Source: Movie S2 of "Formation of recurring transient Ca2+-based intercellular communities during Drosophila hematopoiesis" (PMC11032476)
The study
The authors dissect intact lymph glands, the blood-forming organ of Drosophila larvae, keep them alive in culture and image calcium in individual blood progenitors. They use computation to ask how the signals of different cells relate in space and time.

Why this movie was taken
It is part of the basic description of untreated, wild-type glands. Progenitors express the calcium sensor GCaMP6f under Tep4-Gal4 (green, brighter when calcium rises). It is a single confocal view (40x oil objective). Dots mark cell centres, placed by hand; in a related figure blue means inactive and red means active, but the colour shades here and the one white-ringed dot are not explained. Any red, white or yellow polygon is an annotation added by the authors around cells grouped by their analysis software, not a structure. The printed clock runs from 00:04:38 to 00:08:53, read here as h:min:s. Scale bar 14 µm, about two cell diameters. The larval stage is not stated for this movie.

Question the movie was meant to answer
When and where does calcium change in individual progenitors, and how does activity in one cell relate to that in its neighbours?

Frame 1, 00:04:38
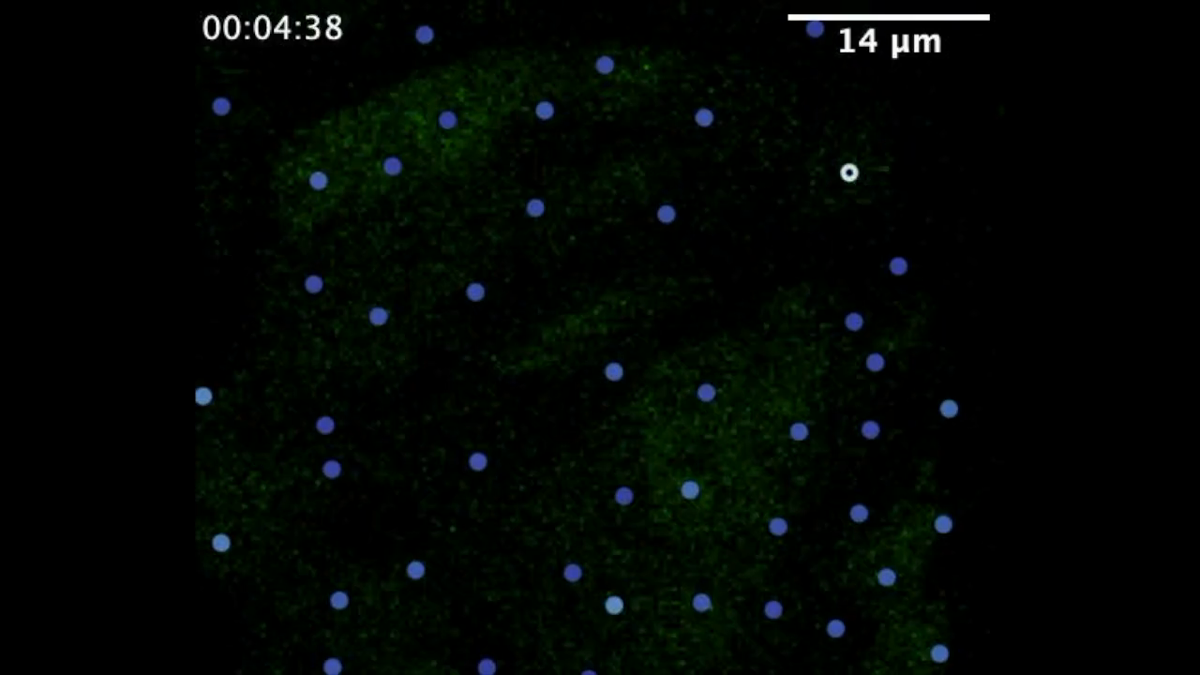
The lymph gland is the larval blood-forming organ, and its Tep4-expressing progenitors are packed together as an undifferentiated reserve that can later become blood cells. In other work, lowering cytosolic calcium in these progenitors causes loss of progenitor markers and more differentiation [PMC8415499], and a gap-junction network is reported to mediate calcium signalling in this gland [PMC12665145]. In such cells, cytosolic calcium is generally kept low by pumps into the ER and out of the cell. A spike typically begins when IP3 receptors release ER calcium, can be sustained by entry from outside, and ends as the pumps clear it. GCaMP6f in the cytosol brightens as it binds calcium, so each progenitor reports its own spikes. The experiment asks whether these arise independently or pass between neighbours.

At this moment the progenitors are mostly at rest: GCaMP6f is barely above background around nearly all the marked centres, and no cell has a strong spike. One ringed progenitor near a gland edge carries a faint halo in otherwise dark tissue, so it may be at the start or end of a small rise. A band of progenitors along one gland margin and a broader patch deeper in the tissue are slightly brighter, with diffuse edges. These cells may have higher resting calcium, but uneven sensor expression or focal depth would look the same; Tep4-Gal4 expression is known to vary widely between progenitors [PMC12665145]. A single frame cannot separate these; only a change over time can.

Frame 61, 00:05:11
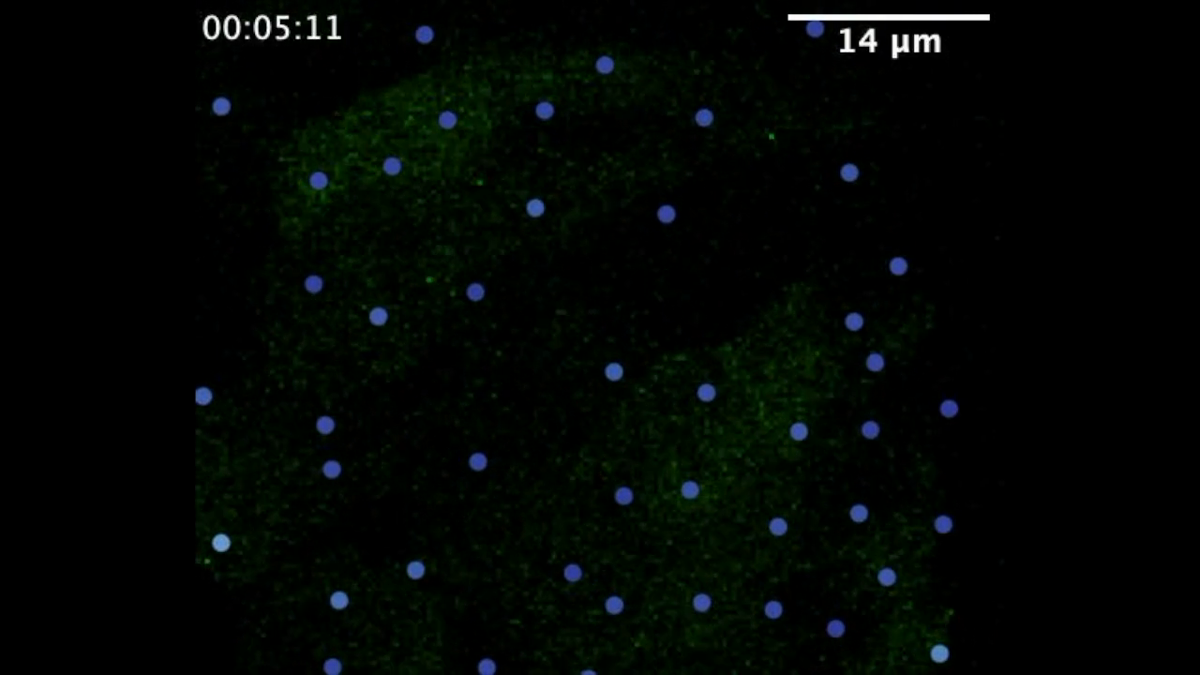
Two progenitors fire brief, weak calcium transients before the tissue settles again. The ringed cell near the gland edge brightened to a cell-sized halo by 00:04:40, fell to about half by 00:04:45-00:04:47 and was dark by 00:04:54. Its marker shifted to the active shade and then to the inactive one. A progenitor in the deeper patch also peaked at 00:04:40, halved over about five seconds and reached its resting level by about 00:04:52. Such small, quickly decaying transients suggest limited ER release that pumps soon cleared, without sustained entry.

The two cells lie nearly 20 µm apart with quiet tissue between them, and the ringed cell was already faintly bright when the movie began. Peaking in the same image, about 2 s after the start, therefore does not show that a signal passed between them. A thin strip of signal between them also faded by about 00:04:50, probably the end of an earlier rise in a slender unmarked cell. The marginal band stayed steady throughout, which favours higher baseline calcium or sensor expression over a decaying spike.

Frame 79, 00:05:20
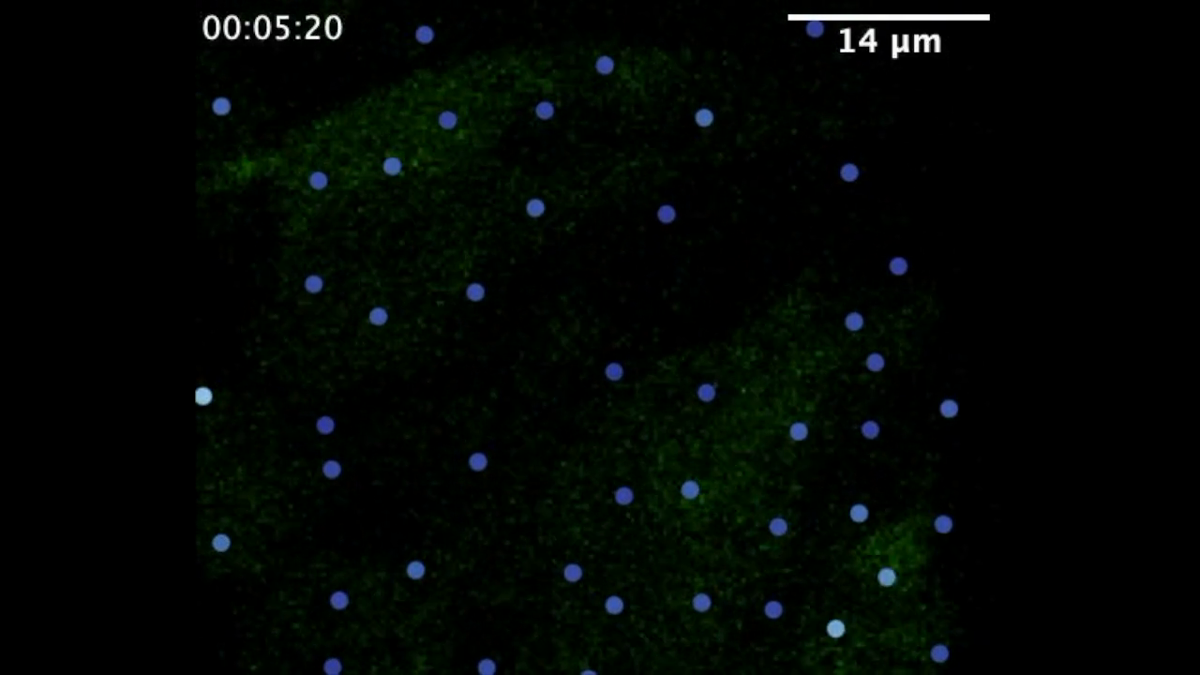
Two neighbouring progenitors at the lower gland edge begin to rise together. One now has a clear cell-sized halo, at about twice its resting GCaMP6f. The marked cell about 5 µm away brightens weakly in the same image, and both markers turn lighter. Both were at their resting level at 00:05:18, so the two rises start within one image interval, about 2.3 s, and their order cannot be read. IP3 or calcium crossing gap junctions could link them, and so could a trigger that reaches both cells.

The outermost cell, about 6 µm from the first, keeps a faint glow and an often lighter marker, but this did not change beyond its usual fluctuation. Higher sensor level or baseline calcium explains it more simply than a preceding spike.

At the opposite edge, one marker dims as another about 10 µm away lightens, with no measurable change in the sensor around either, so this is not evidence of a handover. Beyond the end of the marginal band, a thin strip lit abruptly at 00:05:18 and persists, probably calcium rising in part of an unmarked cell, although a slight focal shift could also reveal it.

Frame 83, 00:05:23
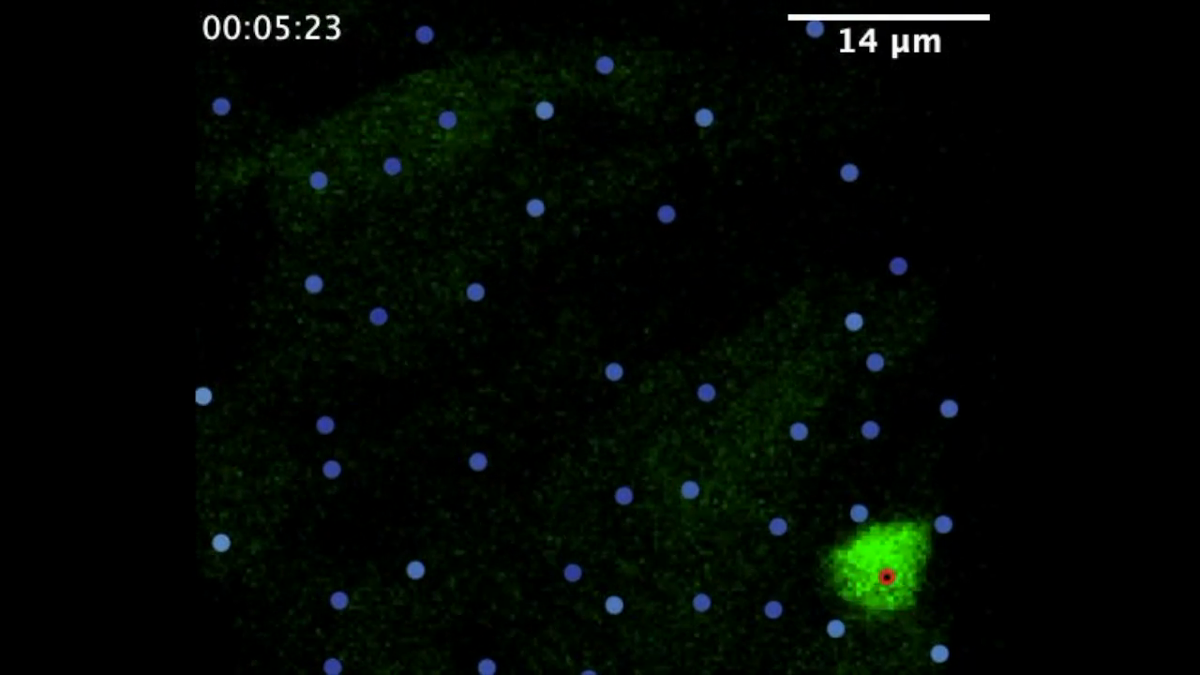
One progenitor at the lower gland edge now fires the first full calcium spike of the movie. It is the cell whose halo appeared at 00:05:20. After that faint foot, GCaMP6f rose about sevenfold within one image interval of some 2.3 s to fill a sharply bounded area about 7 µm wide, one cell diameter, and its marker turned active. A small foot followed by a steep rise suggests regenerative release: a little calcium sensitises IP3 receptors, which open more channels until the ER discharges cell-wide. Store release and entry from outside cannot be separated here.

The spike stops at the cell's outline, so it has not spread at full strength. The cell about 5 µm away, which began to rise at the same time, stays only weakly raised. Its calcium increase is real but far below its neighbour's, so two adjacent cells that started together have responded very differently, perhaps because one lay below its threshold for regenerative release or has less sensor. The strip beyond the marginal band has weakened but is still visible.

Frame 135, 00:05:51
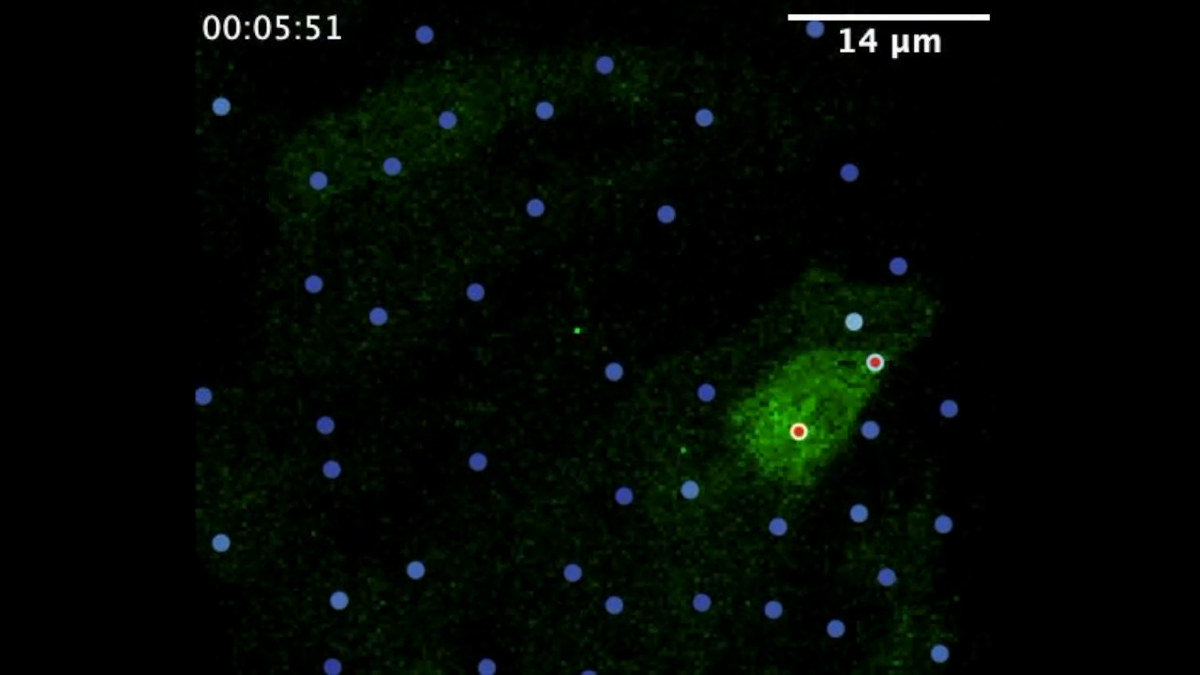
The first cell clears its calcium, and two touching progenitors in the deeper patch rise just after that signal vanishes. The first cell's GCaMP6f fell by 00:05:30, then held a plateau near half its peak until 00:05:41, dropped to a faint halo by 00:05:44 and was gone by 00:05:51. In cultured cells GCaMP6f lengthens calcium decays compared with faster, lower-affinity sensors [PMC5138832], so it may exaggerate the slowness. A plateau that ends abruptly is harder to explain by the sensor alone and suggests continued release or entry that then stopped. Its weakly raised neighbour faded by about 00:05:39.

The two deeper cells rose between 00:05:48 and 00:05:51 and together fill an area 9-10 µm across, dimmer than the first peak. One is a narrow cell on the gland-edge side, the other the larger cell beside it. Starting within one image interval, they cannot be put in order. Marked cells between this pair and the first cell, about 12 µm away, stayed quiet, so passage from the first cell is not visible; an unseen route or coincidence remains possible.

A closer candidate is the cell about 8 µm from the larger one, just beyond the narrow cell. It rose weakly from 00:05:27 and its marker turned active at 00:05:44. A small trigger passing from it through gap junctions would fit.

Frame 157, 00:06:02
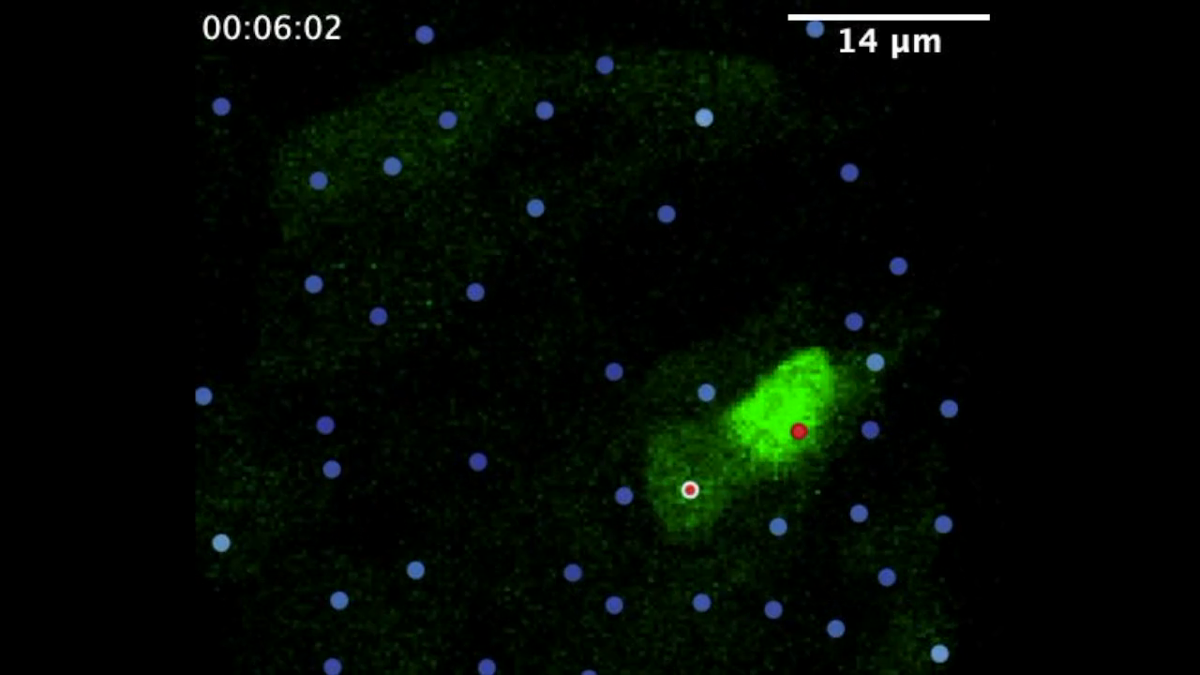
The larger deeper progenitor reaches its full calcium spike, and an adjoining progenitor begins to rise several seconds later. GCaMP6f climbed steeply to 00:05:55 and has stayed high since, so release or entry is keeping pace with the pumps, although a clipped display could hide a slow change.

The next cell, about 8.5 µm deeper, was at rest at 00:05:55, showed a weak rise by 00:05:58 and now fills a cell-shaped area with an active marker. Its own outline argues against glare. The lag and contact fit IP3 or calcium passing through gap junctions and starting ER release, but a shared or independent trigger remains possible.

On the opposite flank, the narrow cell had already reached its much lower peak at 00:05:51, while the larger cell was still climbing, and it now fades. The cell beyond it was back at rest by about 00:05:57. Taken in order of peak, activity moved along a row of four cells from the gland edge inward, which fits a relay, although the middle two started within the same image interval. The far end of the marginal band also brightened slightly from 00:05:55.

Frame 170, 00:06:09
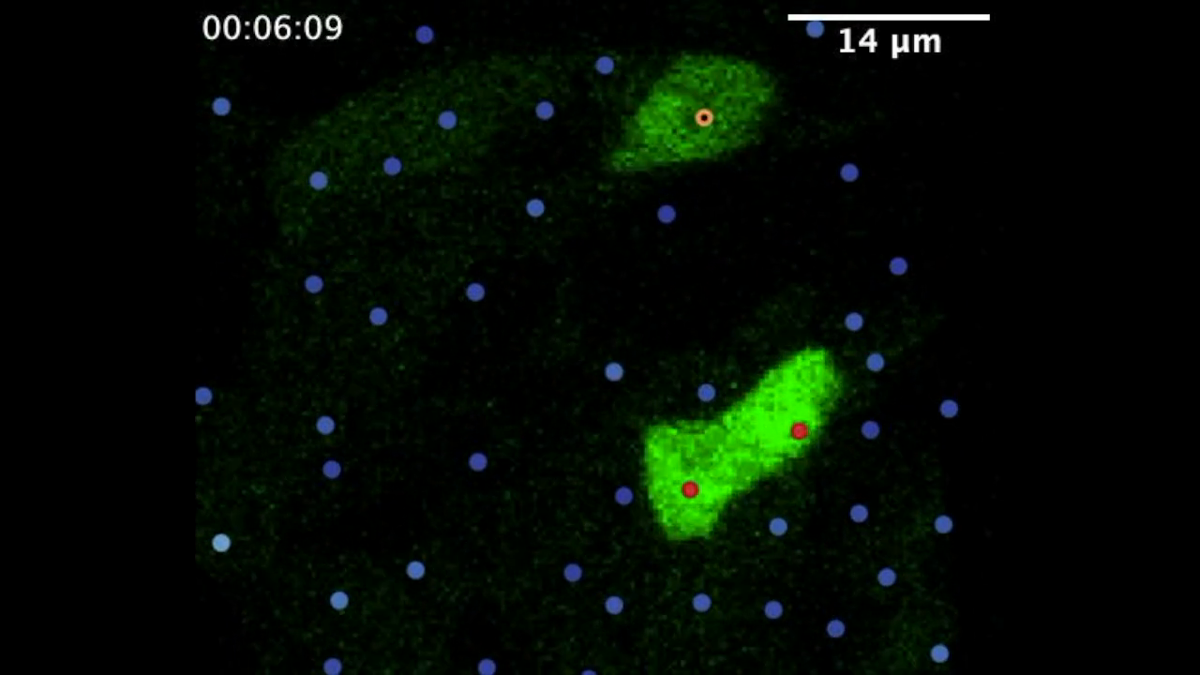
The adjoining progenitor completes its rise to a full calcium spike, and a distant progenitor at the far end of the marginal band fires separately. The adjoining cell brightened across its whole outline, weakly at 00:06:02 and strongly by 00:06:07, while its partner stayed high. This acceleration fits a small trigger, possibly IP3 or calcium arriving through gap junctions, followed by regenerative ER release. The other marked neighbours stayed quiet, so activity did not spread evenly outward; coupling or excitability may differ between cells.

The marginal cell went from faint to clearly bright within about two seconds after 00:06:07. It lies over 20 µm from the active pair with quiet marked cells between, so independent firing is the simpler reading, though a route outside the focal plane is possible. Its outline matches the faint signal already there, while the rest of the band did not follow. The band is therefore not one calcium compartment, and its steady glow probably reflects sensor level or baseline calcium in separate cells.

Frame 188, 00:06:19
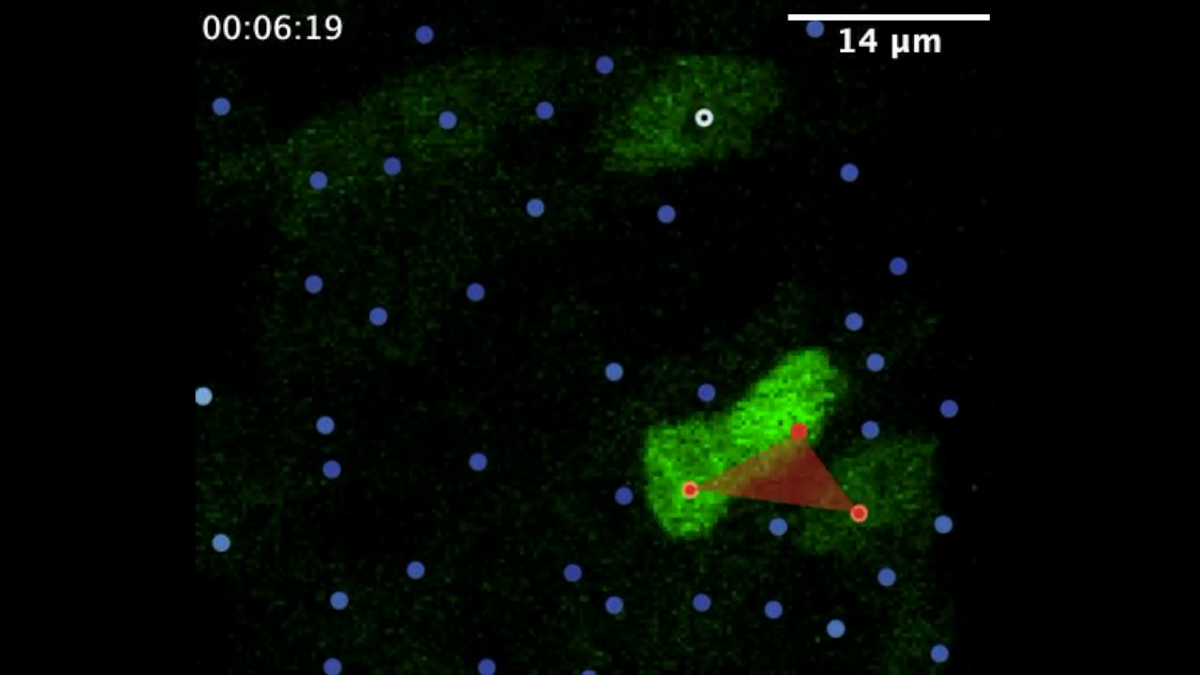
A third progenitor in the deeper patch begins a calcium rise as the first two start to recover. It sits about 7 µm from the earlier-firing cell, on the side away from that cell's first partner. Its marker lightens at 00:06:16, and by 00:06:19 faint GCaMP6f fills a cell-sized area. That is over 20 seconds after the earlier cell peaked, against about seven for the partner. IP3 slowly building up through gap junctions could explain the longer lag, but so could independent firing. Nearer marked cells stay quiet, so proximity alone does not decide who responds. The authors' polygon groups all three; it does not show that a signal passed.

Both spiking cells dim from about 00:06:14. The partner, though later to fire, is already the weaker, so spike length is probably set within each cell by its own release, entry and pumping.

The distant marginal progenitor peaked at 00:06:12 and has since declined steadily to a little under half its peak, without any visible response from its marked neighbours. This favours the earlier reading of independent firing.

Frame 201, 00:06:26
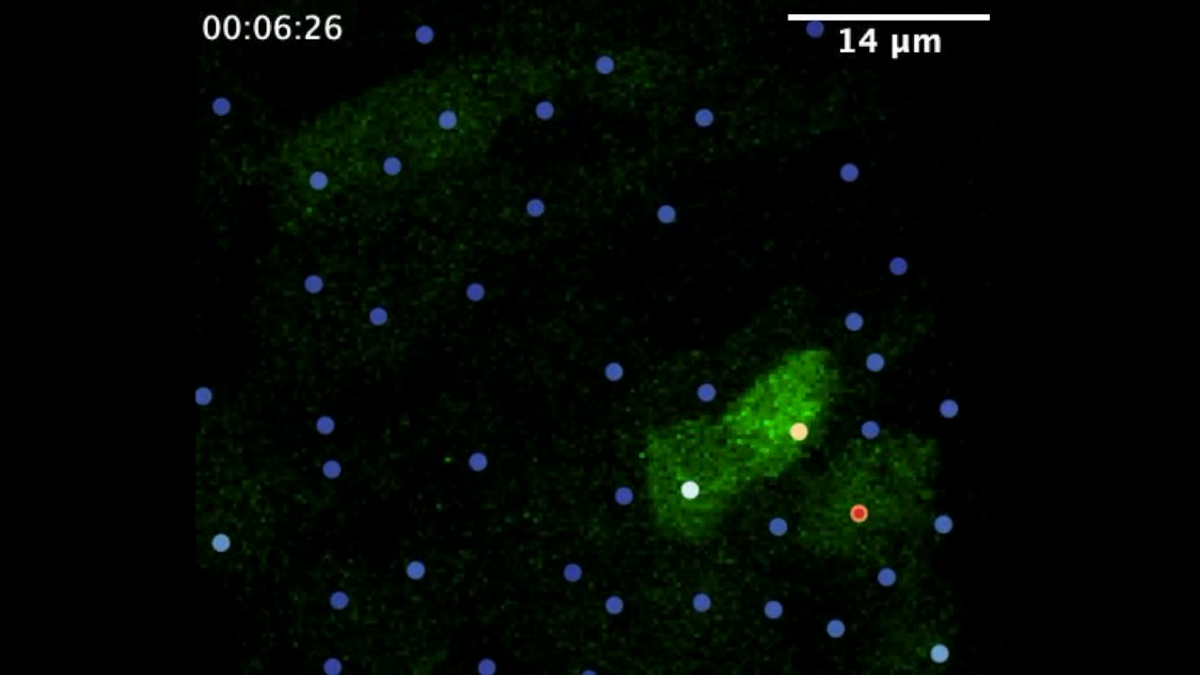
The deeper cluster now recovers, and no new progenitor visibly joins. The first two cells lose GCaMP6f signal steadily rather than abruptly, as expected if pumps are overtaking waning release or entry. The partner remains ahead in this decline, and the step in brightness at their border persists. Any gap junctions are therefore not equalising calcium between them, though they could still pass small amounts of IP3 or calcium as a trigger.

The third cell's rise levelled off near 00:06:21 and dims slightly by 00:06:26, without the steep climb of the other two. It may have received too weak a trigger for full regenerative release, or it may express less sensor or lie partly out of focus. Its marker still reads fully active, so marker shade probably reflects each cell's own range rather than absolute calcium.

The marginal progenitor was back near background by 00:06:23, giving a spike of roughly 15 seconds against over 30 in the first cluster cell.

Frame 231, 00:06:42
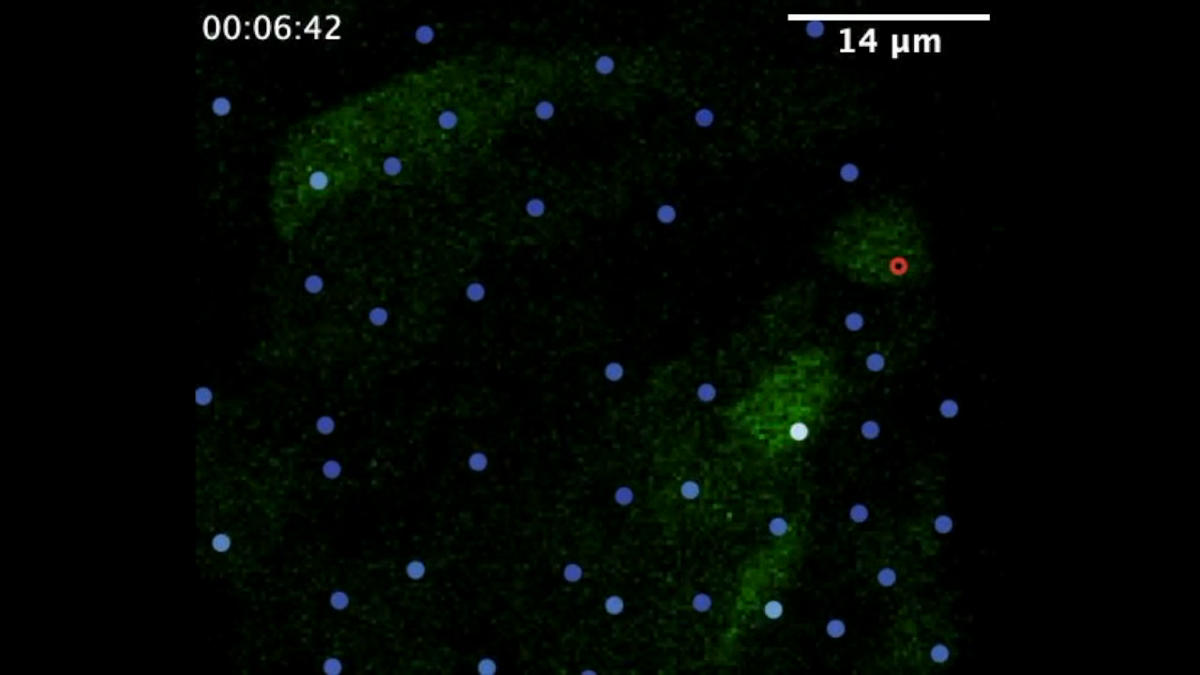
The deeper cluster finishes recovering one cell at a time while progenitors elsewhere begin to rise. The partner and the third cell are near background by about 00:06:33. The first cell instead holds a plateau at roughly 40% of its peak from 00:06:28 to 00:06:40, and only then starts to drop, still glowing at 00:06:42, some 50 seconds after it fired. The lower-edge cell that spiked first also paused near half its peak before falling. A pause followed by a drop suggests that release or entry continued for a while and then stopped, rather than simply slow pumping. That a touching cell cleared long before supports recovery being set within each cell.

A progenitor at the nearby gland edge rises between 00:06:37 and 00:06:42, filling a cell-sized area. It lies some 13 µm from the first cell, with two quiet marked cells between, so a relay is possible only by a silent or unseen route; independent firing is simpler.

Beside the cluster, a narrow strip lights abruptly by 00:06:35 and then weakens, probably calcium in a cell only partly in focus. It appears next to recently active cells, so coupling is plausible but unproven. One end of the marginal band brightens slightly, with its marker lightening by 00:06:42.

